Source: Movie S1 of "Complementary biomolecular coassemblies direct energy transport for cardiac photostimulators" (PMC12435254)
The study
The authors make films from two peptides carrying light-absorbing units, an electron donor (DGREFEF-4T, which includes an RGD cell-adhesion motif) and an electron acceptor (KFKF-PDI). They culture heart muscle cells on these films and test how the cells behave with and without pulsed light.

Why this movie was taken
It is the recording before light stimulation, to be compared with a recording made during 415 nm light pulsed at 2 Hz. It shows neonatal rat ventricular myocytes cultured on the mixed peptide film, which lies on a conductive polymer layer (PEDOT:PSS). The paper says no fibronectin or other matrix coating was used on the peptide films. Single panel; it looks like transmitted-light imaging, and no fluorescent marker is mentioned, so the blue tint is not known to report anything. The printed clock runs from 0 to about 26 s, 34.083 ms per frame (764 frames; many look repeated in this file). Scale bar 100 µm.

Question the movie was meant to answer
Without light stimulation, do the cells in this layer contract, and if so where, how often and how regularly?

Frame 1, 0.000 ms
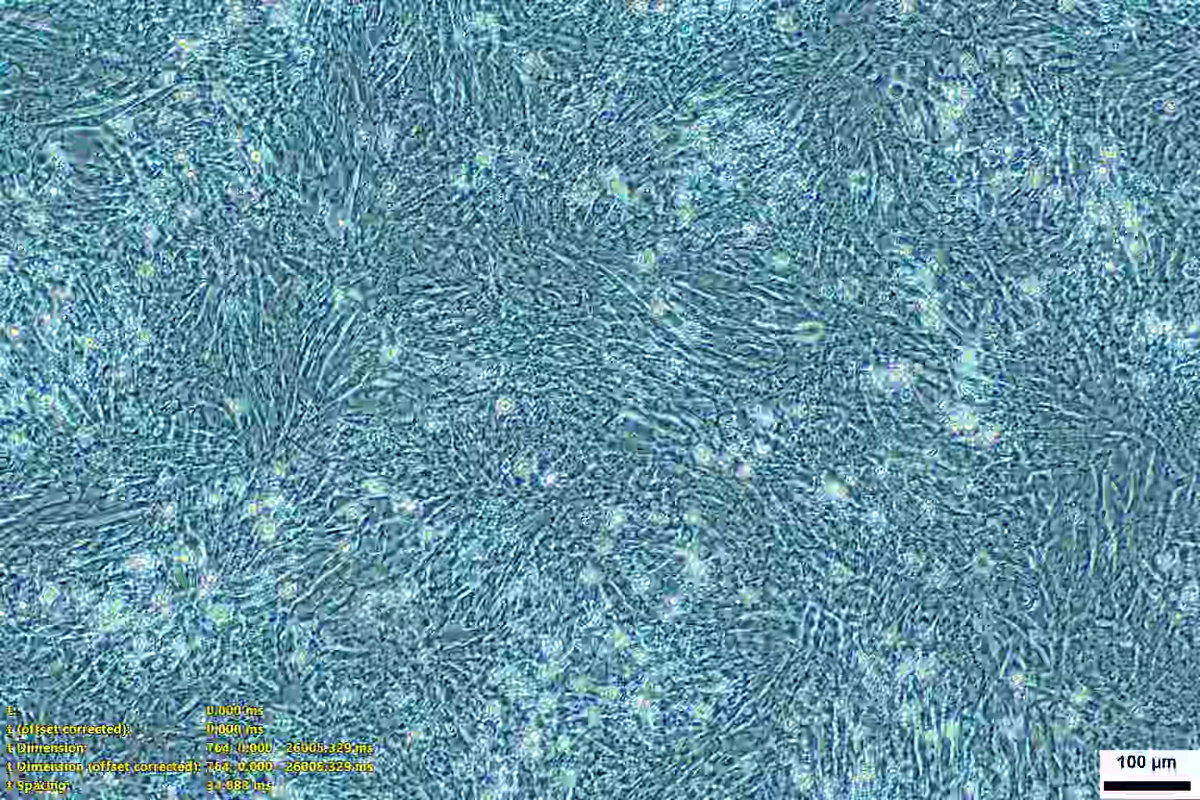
Neonatal rat ventricular myocytes have formed a nearly continuous sheet on the donor-acceptor peptide film, so the system begins as a connected tissue rather than as isolated cells. The elongated cells lie side by side in bundles whose direction changes from one neighbourhood to the next, including a fan-like array. The coverage shows that cells can attach and spread here without a matrix coating; integrins probably grip the donor peptide's RGD motif, perhaps helped by matrix the cells secrete. The bright, rounded bodies scattered over the sheet are probably poorly attached or dying cells, and some of the spindle-shaped cells could be fibroblasts, which this unlabelled image cannot separate from myocytes.

In cultured neonatal myocytes generally, some cells depolarise spontaneously. Gap junctions pass the action potential to their neighbours, calcium enters and triggers release from the sarcoplasmic reticulum, and the sarcomeres shorten, pulling on adjacent cells and the film. Varied alignment would make them pull in different directions, and poor coupling could leave separate beating patches.

This recording asks what rhythm, if any, the sheet generates before the 2 Hz light pulses. At time zero, a single still cannot tell relaxed cells from contracted ones; beating must be judged from repeated, reversible displacement.

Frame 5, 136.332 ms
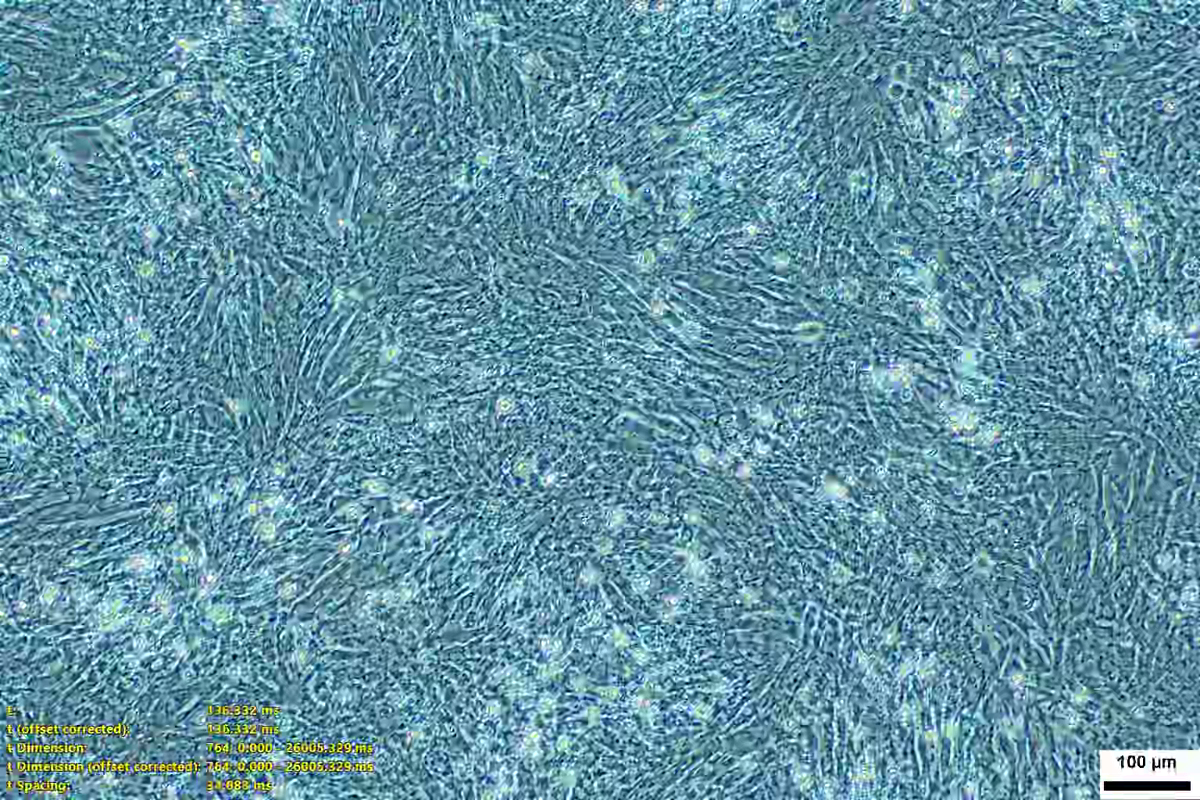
The sheet makes no clear contraction in these first 136 ms. The fan-like array, the neighbouring bundles and the rounded bodies resting on them keep their positions and spacing, and no group of cells shortens or drags its neighbours beyond the small texture differences that video compression could cause.

The myocytes are probably in the resting phase between beats, with cytosolic calcium low and sarcomeres relaxed, although weak shortening in a firmly attached layer could be too small to see at this magnification. In neonatal rat cultures generally, a twitch rises within about 100 to 200 ms, so a strong beat starting at time zero should already have moved the cells. Spontaneous beats often come several hundred milliseconds or more apart, however, so this short stillness does not show that the sheet is quiescent. It does provide a provisional reference position for judging later movement.

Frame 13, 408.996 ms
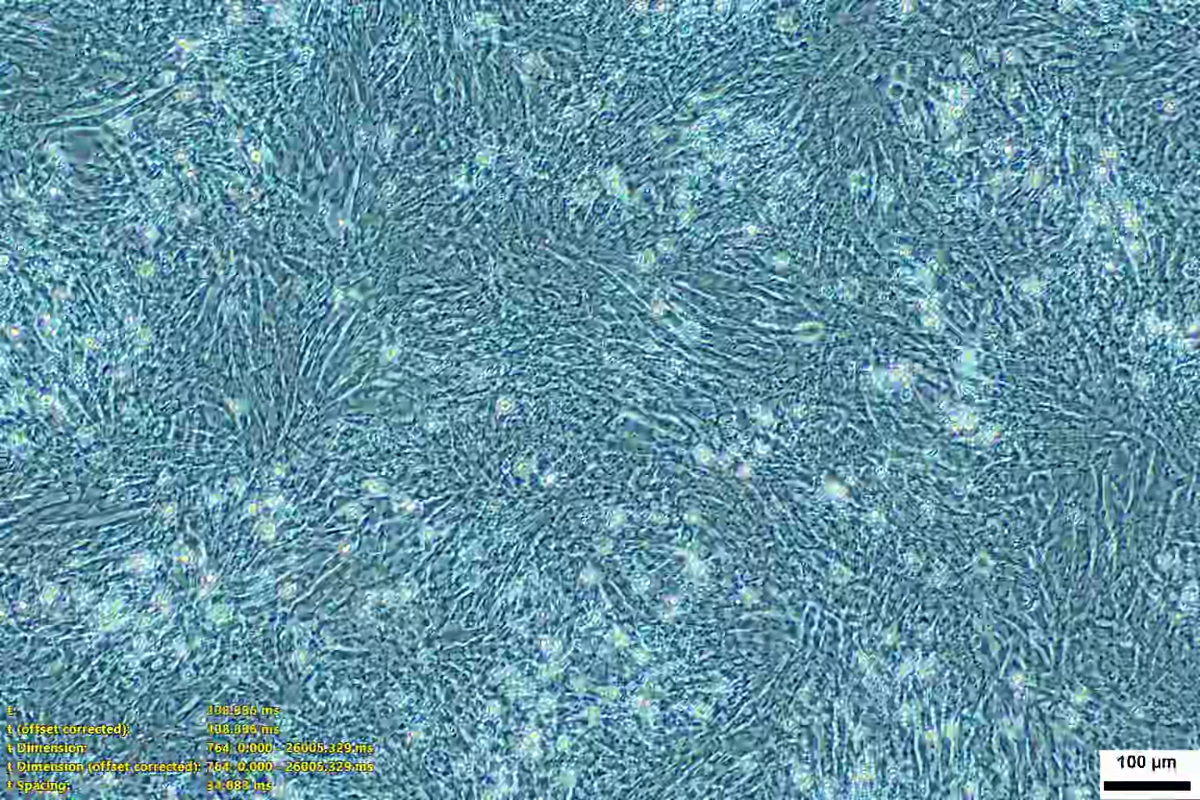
The sheet still shows no contraction by 409 ms. Bundles running in different directions, including the fan-like array and the near-parallel cells toward the right edge, keep their spacing. The rounded bodies lying on them are not pulled and released, and the slight texture differences have no shared direction.

The myocytes are therefore probably still in diastole, with any pacemaking cells drifting toward threshold without any visible effect. The file barely renews the picture between the previous view and this one, so the test is weaker than 273 ms of real recording: a sustained, sheet-wide pull would probably still show, but a brief or weak twitch could be lost.

The quiet period is also shorter than the 500 ms cycle of the later 2 Hz light pulses. It cannot yet separate a spontaneous rhythm from true quiescence, or from electrical activity with little shortening.

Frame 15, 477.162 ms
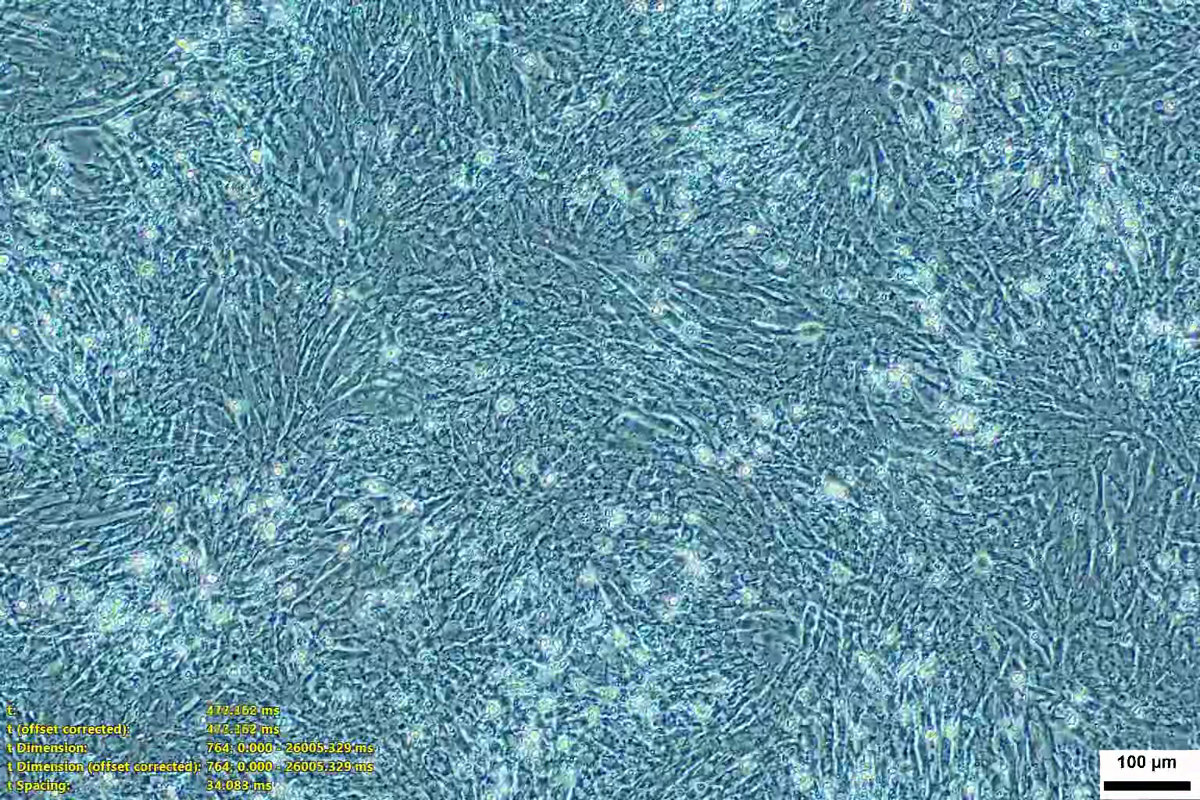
The myocyte sheet still shows no contraction at 477 ms. The roots of the fan-like array, the oblique bundles below it and the rounded bodies resting on them all hold their positions. Cell outlines look crisper throughout because the file now renews the whole picture for the first time; nothing is displaced, so this is not cells thickening as they shorten.

The useful comparison is therefore with the picture from about 136 ms, some 340 ms earlier. Both show bundles at the same spacing, so the sheet was not held shortened at either moment, and most sarcomeres were probably relaxed. A twitch that rose and fell between them could have gone unseen, as could weak shortening against a firmly gripped film.

The stillness spans nearly one 500 ms cycle of the later light pulses, but with so few independent pictures it only hints that there is no fast beat. A slower rhythm, or small local beating patches, remains fully possible.

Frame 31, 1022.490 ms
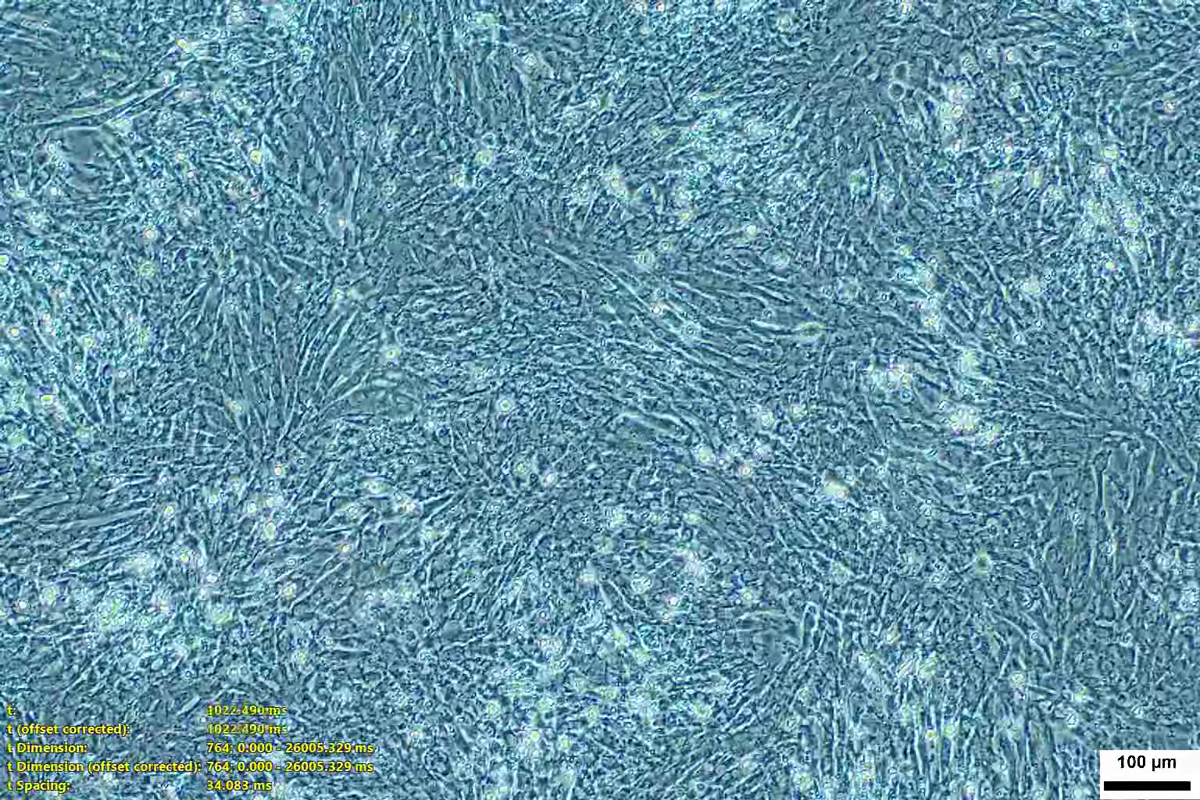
The myocyte sheet remains without a visible contraction through the first second. The fan-like array, the oblique bundles below its root and the rounded bodies on them keep the same spacing, with no pull toward an active patch and no return. The small differences in cell texture have no common direction, so they are more likely compression than sarcomere shortening.

The evidence has a hole here: from about 0.55 to 0.9 s the file repeats almost the same picture, so a twitch in that gap could be missed. The two well-renewed pictures are 545 ms apart, close to the 500 ms cycle of the later light pulses, so a 2 Hz beat could be caught twice near the same phase. Spontaneous beating in neonatal rat cultures is often around one to a few beats per second, and a sheet beating that fast is not yet excluded. Weak shortening against firm adhesions would look much the same, and the remaining 25 s must decide.

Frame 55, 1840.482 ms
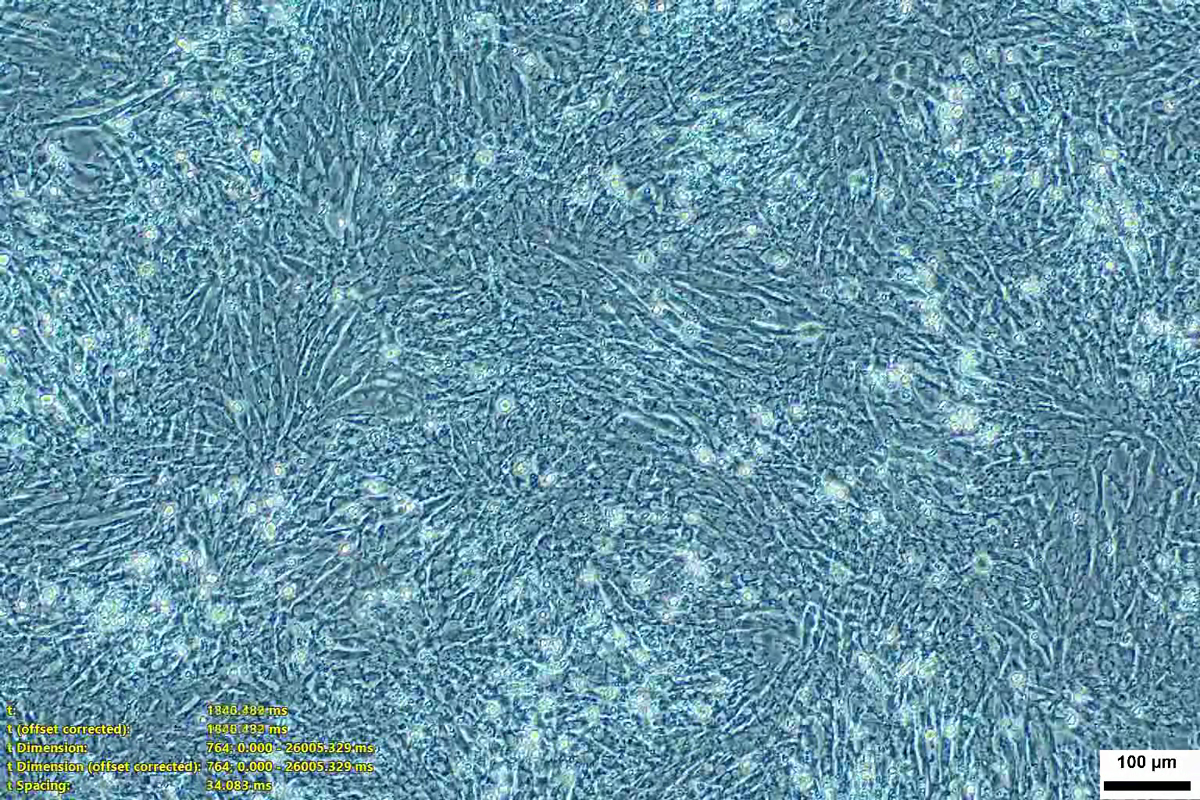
The myocyte sheet stays mechanically quiet through this 818 ms interval. The oblique bundles in the middle of the sheet, the fan-like array beside them and the rounded bodies on top keep their spacing throughout. No patch pulls inward and relaxes, and the faint changes in cell texture are no larger than compression flicker.

The picture is renewed at several uneven moments here, which weakens the earlier possibility that a beat simply fell between views: a twitch lasting a few hundred milliseconds, as is usual in neonatal rat cultures, would probably have been caught partway if it moved the bundles visibly. A strong, sheet-wide rhythm much above one beat per second is becoming unlikely, though small or weakly shortening patches could still escape notice.

Probably few cells are reaching threshold, or no pacemaking group is driving enough coupled neighbours. Slow beating with long pauses, immature contractile machinery and non-myocytes in the layer all remain possible, and stillness alone cannot distinguish electrical silence from action potentials with little shortening.

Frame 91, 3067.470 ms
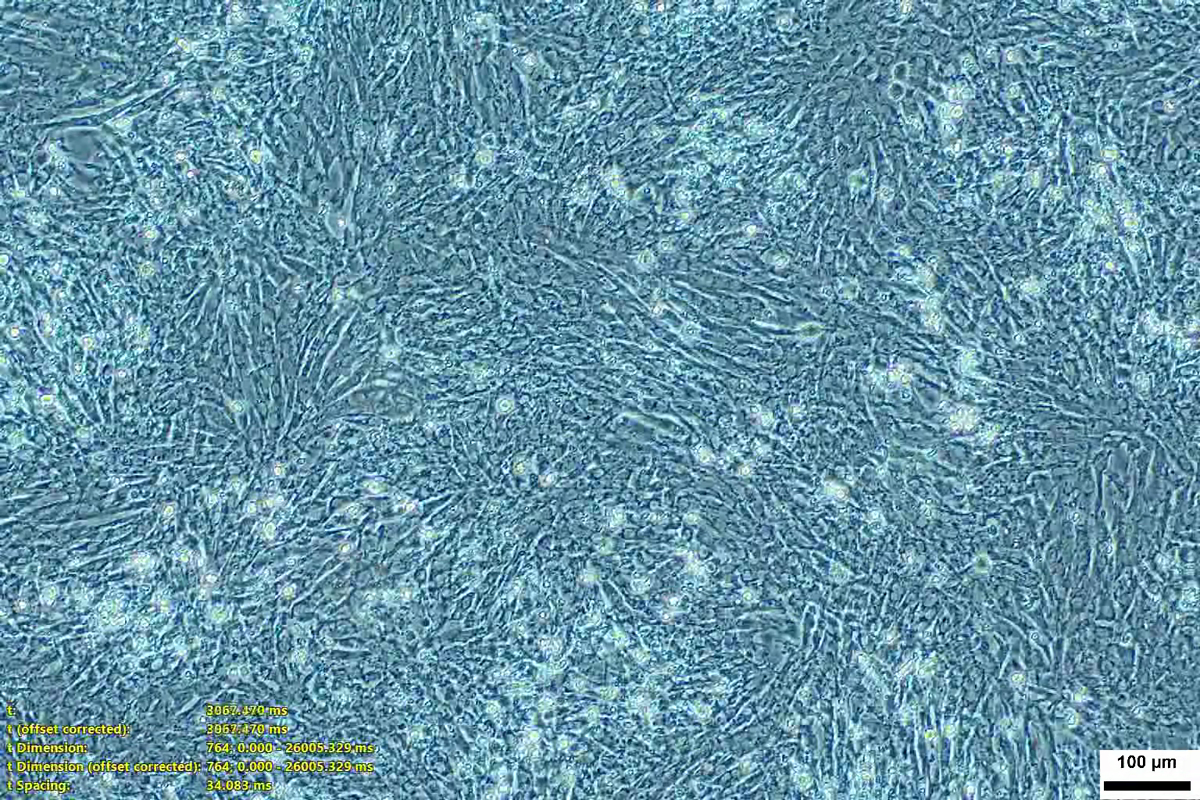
The myocyte sheet still does not visibly contract over this 1.2 s interval. The cells around the root of the fan-like array, the long parallel cells beside it and the rounded bodies on top keep their spacing, with no shared pull and recoil.

With about 3 s now quiet, a strong, sheet-wide beat at around one per second, common in neonatal rat cultures, looks unlikely. A brief or local twitch could still be missed, especially as repeated frames in this file may make the real sampling coarser than the clock suggests.

The steady spacing also shows no slow, sustained shortening, so the sheet is probably resting rather than held in contracture. Healthy but unexcited myocytes could look like this if inward-rectifier potassium current holds them below threshold, but so could poorly excitable or damaged ones. A response to the later light pulses would help separate these possibilities.

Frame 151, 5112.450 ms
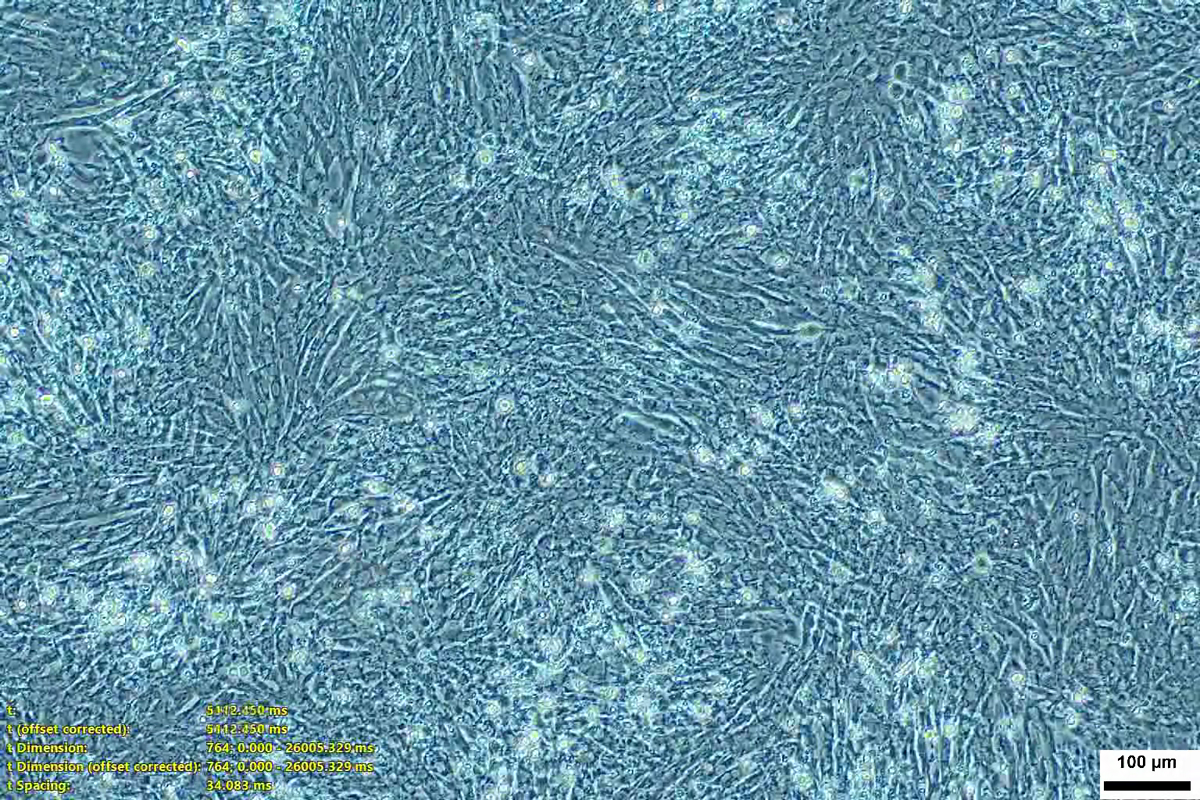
The myocyte sheet still produces no clear contraction over these 2 s. The long cells of the fan-like array, the bundles around it and the rounded bodies on top keep their positions, with no shared pull followed by release. The latest view has slightly softer detail in the cells around the fan's root. A local twitch could thicken cells and change their contrast, but these cells shift by no more than about 0.2 µm, within the measurement noise, and their detail fades only slightly between picture renewals, so compression is the likely cause.

With about 5 s now passed, a regular, strong, sheet-wide rhythm near one beat per second is hard to reconcile with the stillness. Very slow or irregular firing remains possible, as does a small patch whose current is drained by many resting, coupled neighbours before they reach threshold. That electrical load is known in cardiac tissue generally, but this movie cannot show whether it operates here.

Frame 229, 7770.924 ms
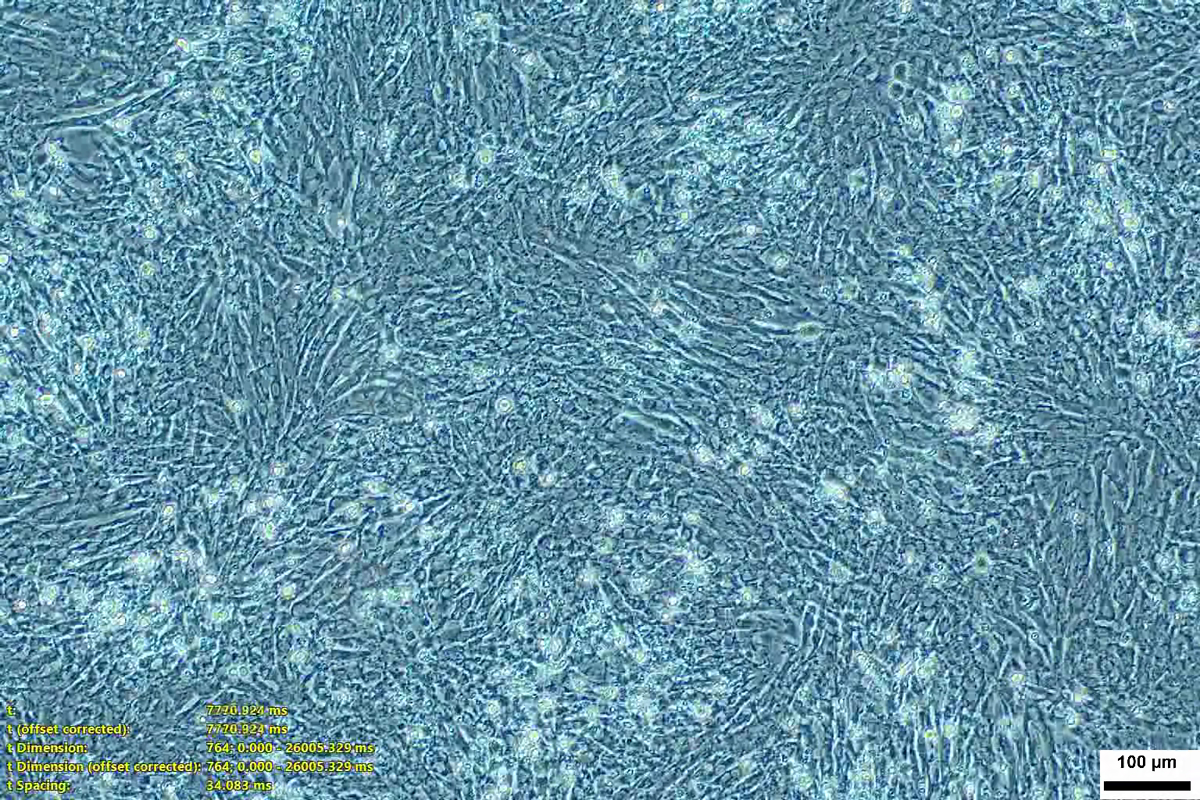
The myocyte sheet stays mechanically quiet through another 2.7 s. The fan-like array, the bundles below its root and the rounded bodies on top hold their spacing, with no shared pull and recoil. The softer contrast near the fan's root has not developed into repeated displacement, which further disfavours a local twitch there.

With nearly 8 s now passed, any spontaneous beating is probably sparse, very local or too weak to see. Low temperature, which slows pacemaking generally, is another possible cause, but the recording conditions are not given.

The peptide film probably absorbs some of the imaging light, yet that light evokes no visible contraction. If the film acts through brief charging currents at light onset, steady illumination might provide little stimulus, but this recording cannot test that.

